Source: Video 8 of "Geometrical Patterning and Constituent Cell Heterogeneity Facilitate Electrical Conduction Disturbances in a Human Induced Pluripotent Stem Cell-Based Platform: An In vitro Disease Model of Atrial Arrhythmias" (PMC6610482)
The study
The authors grow flat sheets of atrial-like cardiomyocytes made from human induced pluripotent stem cells (201B7 line, treated with retinoic acid), with or without human atrial fibroblasts, in silicone moulds of different shapes, and test how shape, cell mix and pacing rate affect electrical conduction.

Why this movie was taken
It shows a sheet of 70% cardiomyocytes and 30% fibroblasts in the narrow isthmus mould, where a 1 to 2 mm strand opens abruptly into a wide circular area on the right. Electrical field pacing, most likely at 4 Hz, is delivered in a circular area to the left, outside the view. Grey is the camera image of the preparation loaded with the voltage-sensitive dye FluoVolt; blebbistatin stops contraction. The cyan overlay probably marks the processed voltage signal, but no colour key is given. The camera field is 5.76 × 4.8 mm, recorded at 5 or 10 ms per frame; movie playback timing is not stated.

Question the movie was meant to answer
Where in the field does electrical activity appear during pacing, and how does it spread over time?

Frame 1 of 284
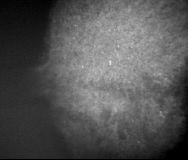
This co-culture works as an excitable sheet: when one atrial-like cardiomyocyte depolarizes, sodium channels drive the fast upstroke and current passes through gap junctions to bring its neighbours to threshold. The fibroblasts, nominally 30% of the cells, fire no action potentials. In other cultures they separate myocytes or, when coupled to them, draw current and partly depolarize them, which slows conduction.

Geometry adds a second stress. A wave paced in the unseen circular area must travel along the narrow strand, where each excited cell has few neighbours to charge, then enter the wide area, where a small group of cells must suddenly supply many. This source–sink mismatch can delay or block the wave at the mouth, more readily at about 4 Hz, when cells have only some 250 ms to recover. The experiment asks whether paced waves cross, or whether activity arises elsewhere.

For now no part of the sheet is marked as active, so the cells are probably at rest between beats, though one raw FluoVolt image cannot prove it. The dye-loaded tissue fills the expansion and flares from a faint strand at its left margin. Its patchy staining, dimmer in the lower half, suggests uneven cell density or dye loading, but cannot separate myocytes from fibroblasts.

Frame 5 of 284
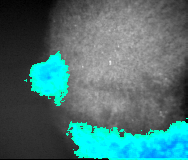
Two separate groups of cardiomyocytes are now depolarizing, if the overlay marks voltage as presumed. Activity appears first at the isthmus mouth, where a paced wave from the strand would emerge. Almost at once, cells along the lower edge of the wide area also activate, and their front sweeps up into the sheet. Unmarked tissue lies between the two, so the lower wave did not visibly spread from the mouth.

The lower activity starts at the border of the view, so it may have begun outside it: an automatic focus, cells captured directly by the field stimulus, or a wave circling from an earlier beat all fit.

In the latest step the lower front gains roughly 0.5 to 0.8 mm, the mouth front only about 0.2 mm, less than in its previous step. That suits source–sink loading, where few emerging cells must charge many, though the display threshold could exaggerate it. Whether the mouth wave continues or stalls is still open.

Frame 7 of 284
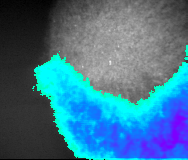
The two waves have met and fused: cells between the isthmus mouth and the lower border, unmarked before, depolarize across the whole gap, probably because current reaches them from both sides. The fused front is a cup closing on resting tissue. Such a concave front should favour conduction, since many excited cells feed fewer resting ones, the reverse of the mouth. The mouth wave therefore contributed to the merged front, although the fusion leaves it unclear whether it could have crossed alone.

The lower wave still dominates. Its front climbs about 1 mm in the middle and nearly 2 mm along the right flank, against roughly 0.4 mm directly ahead of the mouth. The presumed voltage signal is strongest at lower right, and a separate patch lights farther up that margin, which fits activation arriving from outside the view. That still doesn't separate a focus, field capture or a circling wave. The mouth signal weakens slightly, perhaps as early repolarization begins there.

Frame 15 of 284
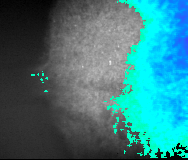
The wave runs partway around the sheet but fails to invade all of it. Cardiomyocytes along the right flank depolarize almost together up to the top of the view, and a thin band then extends toward the isthmus side along the upper border, probably fed partly from outside the view. The lower front gains about 0.7 mm through the mid-sheet and nearly 2 mm nearer the right flank, then stalls, leaving a pocket of the upper sheet, above and ahead of the mouth, unmarked throughout.

I expected the concave front to close, and it did not. The pocket may still be refractory from an earlier beat, or poorly coupled or loaded by fibroblasts; a response below the display threshold remains possible, though staining there is bright.

Repolarization, presumably as potassium currents outweigh inward current, then spreads from the mouth and lower isthmus side, while the signal persists longest but weakens on the right. Cells at the mouth recover early, so they could be re-excited soon. A few specks there now might begin another wave, but are too sparse to count.

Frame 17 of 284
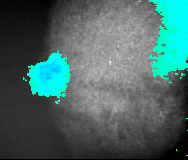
Cardiomyocytes at the isthmus mouth fire again before the previous beat has fully recovered, so the sparse specks noted there were the start of a new wave. A patch roughly 1 mm across depolarizes almost at once and its core signal strengthens, but in the latest step its edge enters the wide area by only about 0.25 mm. Slow entry again fits source–sink loading, with residual refractoriness ahead a possible addition. A paced beat arriving through the strand is the likely trigger, although no wave is visible along that dim strand.

Meanwhile, repolarization clears the lower right first and retreats upward, leaving only the upper right flank depolarized. Cells there recover last, matching their later activation, although longer action potentials could contribute.

Unlike last time, no lower-border wave accompanies the mouth activity so far. The mouth wave can therefore be followed alone, and whether it crosses into the recovered sheet is the next test.

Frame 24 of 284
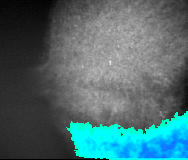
The paced-side wave fails at the isthmus mouth: its front gains only a sliver of wide sheet, then the patch weakens, shrinks and disappears without activating tissue beyond. This is conduction block, probably because the few excited cells cannot charge the many ahead. Residual refractoriness could add to it, but some of that tissue stayed unmarked during the last beat too. The first mouth wave may thus have advanced only because the lower wave met it.

After the right flank also repolarizes, the field falls quiet, then cardiomyocytes along the lower border fire with the mouth silent. Their front rises about 0.5 mm in the latest step, more on the right, with the strongest signal again at lower right. The lower beat came almost together with the first mouth beat but well after the second, which weakens direct capture by every field pulse. An independent focus or re-entry outside the view now fits better.

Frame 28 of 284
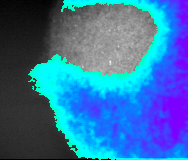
The lower wave repeats its route of the first beat, so one source outside the view probably drives both. Its front climbs the right flank at roughly 1 mm per frame, where a separate patch again lights near the top, then bends along the upper border. Through the middle it gains only 0.3 to 0.5 mm per frame. The fast flank probably reflects a wave running outside the view and entering along the margin. The upper pocket is again bordered on three sides but unmarked, and still open toward the isthmus side; whether it is invaded this time is unsettled.

The mouth cells also fire. A few specks appear there ahead of the lower front, then the whole mouth and strand entrance depolarize within one frame. Backward invasion from the wide sheet is possible, since many cells feed few. But mouth beats now come about every 12 frames, lower beats about every 19, so a paced beat colliding with the lower wave is likelier. Two unequal rhythms strengthen the case for an independent focus or re-entry, though three and two beats are few.

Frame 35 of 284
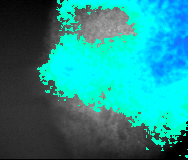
The merged wave now invades the upper pocket that it spared on the first beat. The unmarked region shrinks from about 3 mm across to a few specks within three frames, and partway through, the band along the upper border joins the mouth-side front and closes the last opening on the isthmus side. The lower edge speeds up from roughly 0.3 to 0.6 mm per frame, as expected when a closing concave front concentrates current on fewer resting cells. These cells can respond after all, so the first failure was probably refractoriness or too little current; a fixed lack of excitability is less likely.

Their response looks weak and brief, though: the pocket core, activated last, drops out again after about four frames while tissue around it stays depolarized. Partly electrotonic depolarization, shortened action potentials where fronts collide, or fibroblast loading could explain this, as could the display threshold.

Elsewhere, repolarization starts along the lower isthmus-side border and sweeps upward. The upper right flank again keeps the strongest signal, while the mouth remains depolarized, unlike its early recovery on the first beat.

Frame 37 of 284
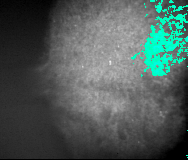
The whole merged beat is now repolarizing, and no new front appears in its wake, so the wave does not re-enter within view. Recovery spreads outward from the briefly active upper pocket and upward from the lower border, where its edge moves about 1 mm in one frame. A weak band from the mouth across the middle persists between these recovering regions, then disappears within a single frame. Such rapid, near-simultaneous loss suggests neighbouring cells reaching the end of their action potentials together, helped by the display cutoff.

Only the upper right flank stays depolarized, weakly and in fragments. It outlasts the lower sheet because it fired about four frames later: its signal lasts about 10 to 11 frames, inside the 9.5 to 12 frames of the lower border, so longer action potentials need not be invoked. It fired before the pocket yet outlasts it because the pocket's own response was so brief.

If the rhythms hold, the mouth should fire in about three frames, slightly before the lower border, testing whether it can cross freshly recovering tissue.

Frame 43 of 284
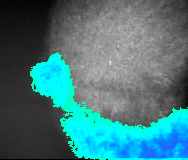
Both rhythms arrive as predicted. After the right flank finishes repolarizing and the field falls silent, a few mouth cells reappear and most of the mouth depolarizes in the next step. Cardiomyocytes along the lower border follow about one frame later. Unmarked tissue still separates them, so backward invasion from the wide sheet cannot have triggered this mouth beat.

The mouth interval is a little longer this time, about 13 frames after the early-looking beat that met the lower wave, and averages 12.5 over three intervals; the lower interval is again about 19, so both sources look regular. The near 3:2 ratio brings them together roughly every 37 frames, repeating the first beat's arrangement. I previously took unequal rhythms to favour an independent lower source, but a 3:2 ratio could also mean the two are coupled.

Whether the mouth wave can cross alone remains untested. Its front gains about 0.3 mm, then 0.2 mm directly ahead, before fusing with the lower wave through a weakly depolarized bridge. The lower front climbs 0.4 to 0.9 mm in that step, so its broad source again does most of the activating.

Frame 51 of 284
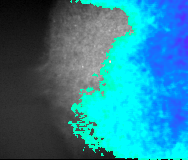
The merged wave again fails to invade the upper pocket. Its front climbs the right flank and bends along the upper border, then slows as it closes in: the right-hand edge advances about 0.4 mm per frame, then less than 0.2 mm, and finally almost stops. This looks like decremental conduction, in which each group of cells passes on less current until its neighbours no longer reach threshold.

The three lower-border beats have therefore met block, invasion and block, suggesting 2:1 conduction into the pocket. Timing favours refractoriness: the pocket last fired around frames 30 to 32 and fell below the cutoff by about frame 35, so this wave reaches its edges only some 18 frames after that upstroke and about 13 after that recovery. Having been spared on the first beat, those cells had longer to recover before the second. Fibroblast loading could lengthen recovery, but that is a guess.

Mouth cells repolarize first, and recovery spreads inward, leaving the right side depolarized. If its rhythm holds, the mouth should fire again in two or three frames.

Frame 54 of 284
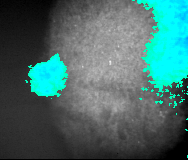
Mouth cells fire again on schedule, and this beat runs alone, with no lower-border activity. Its first cells depolarize within the flare at the strand's end, and one frame later the patch has grown to about 1.2 mm across. Its front moves about 0.4 mm toward the wide sheet while its strand-side edge barely shifts, which fits a paced beat emerging from the strand, though dim staining hides the strand itself.

The previous wave meanwhile repolarizes from the isthmus side inward and from the lower margin upward. The lower right clears by more than 1 mm in one frame, leaving the upper right flank depolarized, as before.

This arrangement matches frame 17, one roughly 37-frame cycle earlier, when the mouth wave blocked. The upper pocket ahead last fired around frames 30 to 32 and recovered by about frame 35, so its cells have had some 19 frames of rest, barring subthreshold depolarization. Failure there now would favour source–sink mismatch over refractoriness. About 2.3 mm of unmarked sheet still separates the two depolarized regions.

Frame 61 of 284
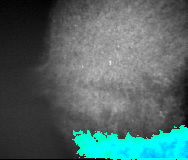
The paced-side wave fails at the isthmus mouth again, one 37-frame cycle after the first clear block. Its core signal strengthens for a frame or two, but its front gains only about 0.2 mm before the patch shrinks and disappears, never reaching the sheet beyond. Mouth cells stay depolarized only about five frames when alone, against at least eight in the second merged beat. Resting neighbours probably drain their current and shorten their action potentials, as source–sink loading predicts.

I overstated this as a test against refractoriness: the upper pocket was rested, but cells just outside the mouth had joined the merged wave and only recently repolarized, so both may contribute.

After a quiet gap, the lower border fires its fourth beat, again about 19 frames after the last. Scattered cells become a band several millimetres wide within one frame, favouring a broad front arriving from outside the view. If 2:1 conduction holds, this wave should invade the pocket.

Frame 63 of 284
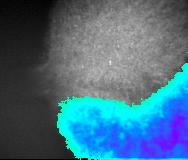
The fourth lower-border beat conducts steadily into the recovered sheet while the mouth stays silent, so cells of the lower sheet are excited without help from the paced side. The front gains about 0.5 mm per frame through the middle and 0.9 to 1 mm along the right flank. A few cells on that margin light just ahead of it, again fitting a wave running outside the view. Signal behind the front strengthens, most at lower right, as cells there complete their upstrokes.

If the mouth's 12-frame rhythm is the 4 Hz pacing, each frame spans about 20 ms, giving roughly 2.5 cm/s through the middle, slow beside tens of cm/s in native atrium. Immature coupling and fibroblast loading could both contribute. The isthmus-side lobe outruns the central notch, probably through locally better conduction or earlier arrival.

The front now nears the mouth's lower lip. The mouth is due in one or two frames, so collision and backward invasion may again be hard to separate. The upper pocket is untested.

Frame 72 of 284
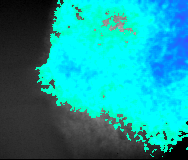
The fourth lower-border wave invades the upper pocket, as 2:1 conduction predicted: its four beats have now given block, invasion, block, invasion. Those cells last fired about 37 frames earlier, so the long rest probably let their sodium channels recover fully. The lower edge speeds up from about 0.3 to 0.6 mm per frame instead of stalling. Cells along the isthmus side bridge the last 0.9 mm gap within one frame, sealing the pocket, which then fills within two frames.

The mouth cells depolarize about 11.5 frames after their last beat, sparsely and then fully. The lower front is already at their lip, so invasion from the sheet could have excited them early; yet the strand-end cells light slightly apart from that front, which fits a paced beat meeting it. Both invaded beats coincide with such mouth firing, so current from the mouth side may help fill the pocket, besides longer rest.

Repolarization again starts along the lower isthmus-side border and moves upward, while the upper right keeps the strongest signal. The pocket core dips below the display cutoff two or three frames after filling, so its response remains weak or brief even after long rest. That makes incomplete recovery a poorer explanation for its small signal; electrotonic loading or colliding fronts fit better.

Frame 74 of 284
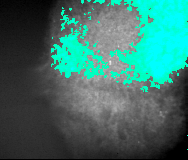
The merged beat is ending, and its recovery largely follows its activation: the lower sheet, which fired first, repolarizes first, probably as potassium currents outweigh the remaining inward current. The recovery edge climbs about 0.4 mm in one frame and then 0.9 mm through the middle, and about 0.6 mm and then 1.6 mm on the right. It finally outruns the upstroke front, so cells that fired later have slightly shorter action potentials: about 11.5 frames at lower right against 10 in the middle and 10.6 on the upper flank.

The upper pocket breaks this order more strongly. Its cells fired last, yet the recovered core widens from scattered gaps to a clear area about 1.5 mm across, nearly joining the recovery from below. Their signal lasted only four or five frames, against roughly 11 at the lower border. The upper right weakens but persists, as one 37-frame cycle earlier.

Mouth cells have dropped below the cutoff, but cells just inside the sheet remain depolarized. The next mouth beat, due in about three frames, will therefore meet barely recovered tissue, where refractoriness could add to source–sink block. No re-entrant front appears.

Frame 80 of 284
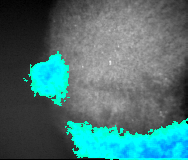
The sheet begins another paired beat, but first the whole field falls silent. The upper right still carries coherent signal and then loses it in a single frame together with everything else. That flank also ended its earlier beats within one or two frames, so terminal repolarization there is probably nearly synchronous, sharpened by the display cutoff.

About three frames later, mouth cells depolarize sparsely, then fully, and lower-border cells follow one frame later, still separated from the mouth by unmarked tissue about 0.5 mm wide. The mouth's front gains about 0.2 mm while its strand-side edge stays put; the lower band gains roughly 0.5 to 0.8 mm. That again suits source–sink loading at the mouth and a broad source below. Tissue just inside the mouth recovered only about three frames before this beat, so refractoriness could add to the slow entry.

The sequence closely repeats frame 5. The mouth beat comes nearly 14 frames after its early predecessor, the lower one 18 to 19 after its own. At all three paired beats so far the lower border trails the mouth by a little under one frame. Independent rhythms would probably have drifted by now, so the 3:2 ratio looks like coupling between the paced side and the lower source.

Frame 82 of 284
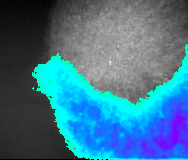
The two waves fuse again, and the merged beat advances mainly on current from the lower source. Cells in the 0.5 mm gap below the mouth depolarize within one frame, probably charged from both sides. Directly ahead of the mouth the front gains about 0.2 mm, then 0.3 to 0.4 mm after fusion, while its upper lip hardly moves. This suggests the lower wave relieves the source–sink load by recruiting more cells beside the mouth.

The right flank climbs about 0.9 mm, then at least 1 mm, against 0.4 to 0.6 mm per frame through the middle. The front therefore becomes a V whose tip lags, although concavity should help conduction there; arrival along the margin and slower local conduction could explain that. Signal strengthens toward the lower right as upstrokes complete, but weakens at the strand end.

The gains nearly match those through frame 7, so the sheet reproduces this kind of paired beat closely. The upper pocket fired on the previous lower beat, about 15 frames ago, so continued 2:1 conduction predicts that it will be spared this time.

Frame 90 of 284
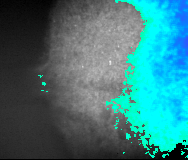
The merged wave is blocked at the upper pocket again and then repolarizes. The right flank fires to the top of the view and a band runs along the upper border, but the pocket's right-hand edge slows from about 0.4 to 0.1 mm per frame, while the lower edge climbs about 0.35 mm per frame and then stops. The pocket core never fires, as 2:1 conduction predicts: five lower beats have now given block, invasion, block, invasion, block. The wave reaches it about 18 frames after its last upstroke, the same short interval as in the previous failure.

Cells bordering the block line on the mouth side stay weakly depolarized for only about four frames, against roughly ten at the lower border. The unfired pocket probably drains their current, or they respond only partly.

Recovery begins at the mouth and sweeps inward, so the upper right again outlasts the rest. A few mouth cells now cross the cutoff, about 11 to 12 frames after their last beat, probably starting the next one. No re-entrant front appears.

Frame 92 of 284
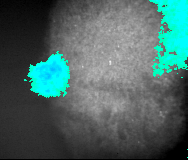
The paced side starts a new beat, confirming that the few mouth cells seen earlier were its onset. Cells at the strand's flare depolarize together into a patch about 1 mm across, and the signal in its core strengthens as upstrokes complete. In the next frame the patch gains about 0.25 mm ahead and as much toward its upper lip, while its strand-side and lower edges move less than 0.1 mm. The front is therefore fanning out, and a convex front spreads its current over more resting cells than it excites, the essence of source–sink loading. The upward gain points toward the pocket that just missed a beat, so better-rested cells there may respond more readily.

Repolarization sweeps up the lower right by about 1 mm, then roughly 1.5 mm, leaving a weakening upper right flank. About 2.5 mm of unmarked sheet separates it from the mouth, and the lower border has not started a wave. This is the arrangement of frames 17 and 54, each about 37 frames earlier than the next, when the mouth wave blocked, so another failure is expected. Such a failure would count as a further beat in support of block at the expansion.

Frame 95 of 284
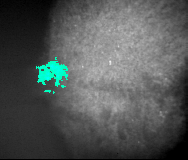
The paced-side wave blocks at the isthmus mouth again. Its front gains only about 0.1 mm toward the sheet, creeps slightly toward the upper lip and stalls, without entering the pocket that missed the last beat. Those cells should be rested, so failure on that side suggests too little current more than refractoriness, although subthreshold depolarization could have left them less excitable.

Mouth signal peaks near the sheet-facing upper part, weakens, then breaks into weak fragments within one frame. Recovery starts at the strand side, as expected for a wave emerging from there, and the lower part then drops out almost at once. This beat again lasts about five frames, consistent with resting neighbours draining its current.

All three isolated mouth beats stop along nearly the same line, within about 0.05 mm. That points to the expansion itself as the site of block: in cultured rat heart cells, too, waves leaving a narrow strand fail where current disperses into a wide sheet (PMC4201087). The rhythms are locked, however, so the tissue ahead is equally recovered each time, and a fixed share of refractoriness cannot be excluded.

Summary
Gap-junction-coupled cardiomyocytes propagate action potentials through this sheet, while fibroblasts probably load or separate them. If the overlay marks depolarization, two rhythms compete. Isthmus-mouth cells fire on average every 12.5 frames, presumably as paced beats emerge. The lower border fires about every 18.7, near frames 4, 23, 42, 60 and 79, from a source probably outside the view.

When both fire closely together (frames 5–7, 43, 80–82), their waves fuse. When the mouth fires alone (frames 17–24, 54–61, 92–95), its wave blocks within a fraction of a millimetre, consistent with source–sink mismatch, perhaps with residual refractoriness. Lower waves climb the sheet, faster along the right flank, and alternately spare (frames 15, 51, 90) and invade (about 30–32, 67–69) an upper pocket. No re-entry appears within view.

Activity after frame 75 repeats the opening closely but not exactly, so it is continued recording and not a replay. The pattern holds to the end of the file: 23 mouth beats, 15 lower beats, eight isolated mouth beats that all stop at nearly the same line, and pocket invasion on every second lower beat. If 12.5 frames equal one 4 Hz cycle, each frame is 20 ms. Another movie, apparently of the same sheet, has mouth beats every 11.1 frames, which would then be 4.5 Hz; this fits but does not prove the time base.

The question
Activity appears at two places: the isthmus mouth and the lower border of the wide area. The lower wave activates most of the sheet, rising through the middle and right flank, then bending along the upper border toward the isthmus side. Mouth activity stays local unless it merges with the lower wave. Frames 5–7 and 43 show both sources, 24 and 61–63 the lower source alone, and 17–24, 54–61 and 95 mouth block.

The movie answers where activity appears and spreads within view clearly, but its origin only partly. The stimulus, the dim strand and the start of the lower wave are not seen. Lower beats trail the preceding mouth beat alternately by about 0.7 and 7 frames, so capture by each field pulse at one fixed delay is unlikely. Outside re-entry or a focus locked to the pacing, and delayed conduction from the paced side with every third beat dropped, remain possible.

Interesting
The upper pocket conducts on alternate lower beats, suggesting 2:1 conduction from long refractoriness or marginal current supply. On invaded beats the mouth also fires as the lower front arrives, so mouth-side current may help. Confidence in the alternation is high, since it holds for all 15 lower beats; confidence in the mechanism is moderate, given the display cutoff. Varying pacing rate and measuring local restitution with a premature stimulus would test it.

Mouth and lower beats keep a 3:2 ratio without visible drift, repeating every 37.5 frames to the end of the file. That makes coupling much likelier than two independent rhythms. In the faster-paced movie, lower waves come mostly once per four mouth beats and start about six or seven frames after one, which also points to dependence on paced input. Confidence in coupling is moderate to high, but low in its route. Wide-field recordings while changing or stopping pacing, then cutting the strand, would test it.

Mouth cells stay depolarized about four frames when alone, about five in paired beats that spare the pocket, and about seven when the whole sheet fires; pocket responses are also brief. Resting neighbours or fibroblasts may drain current and shorten action potentials. Confidence is low to moderate, because the cutoff could shorten weak signals. Unthresholded traces, microelectrode recordings, wider strands and myocyte-only sheets would test this.

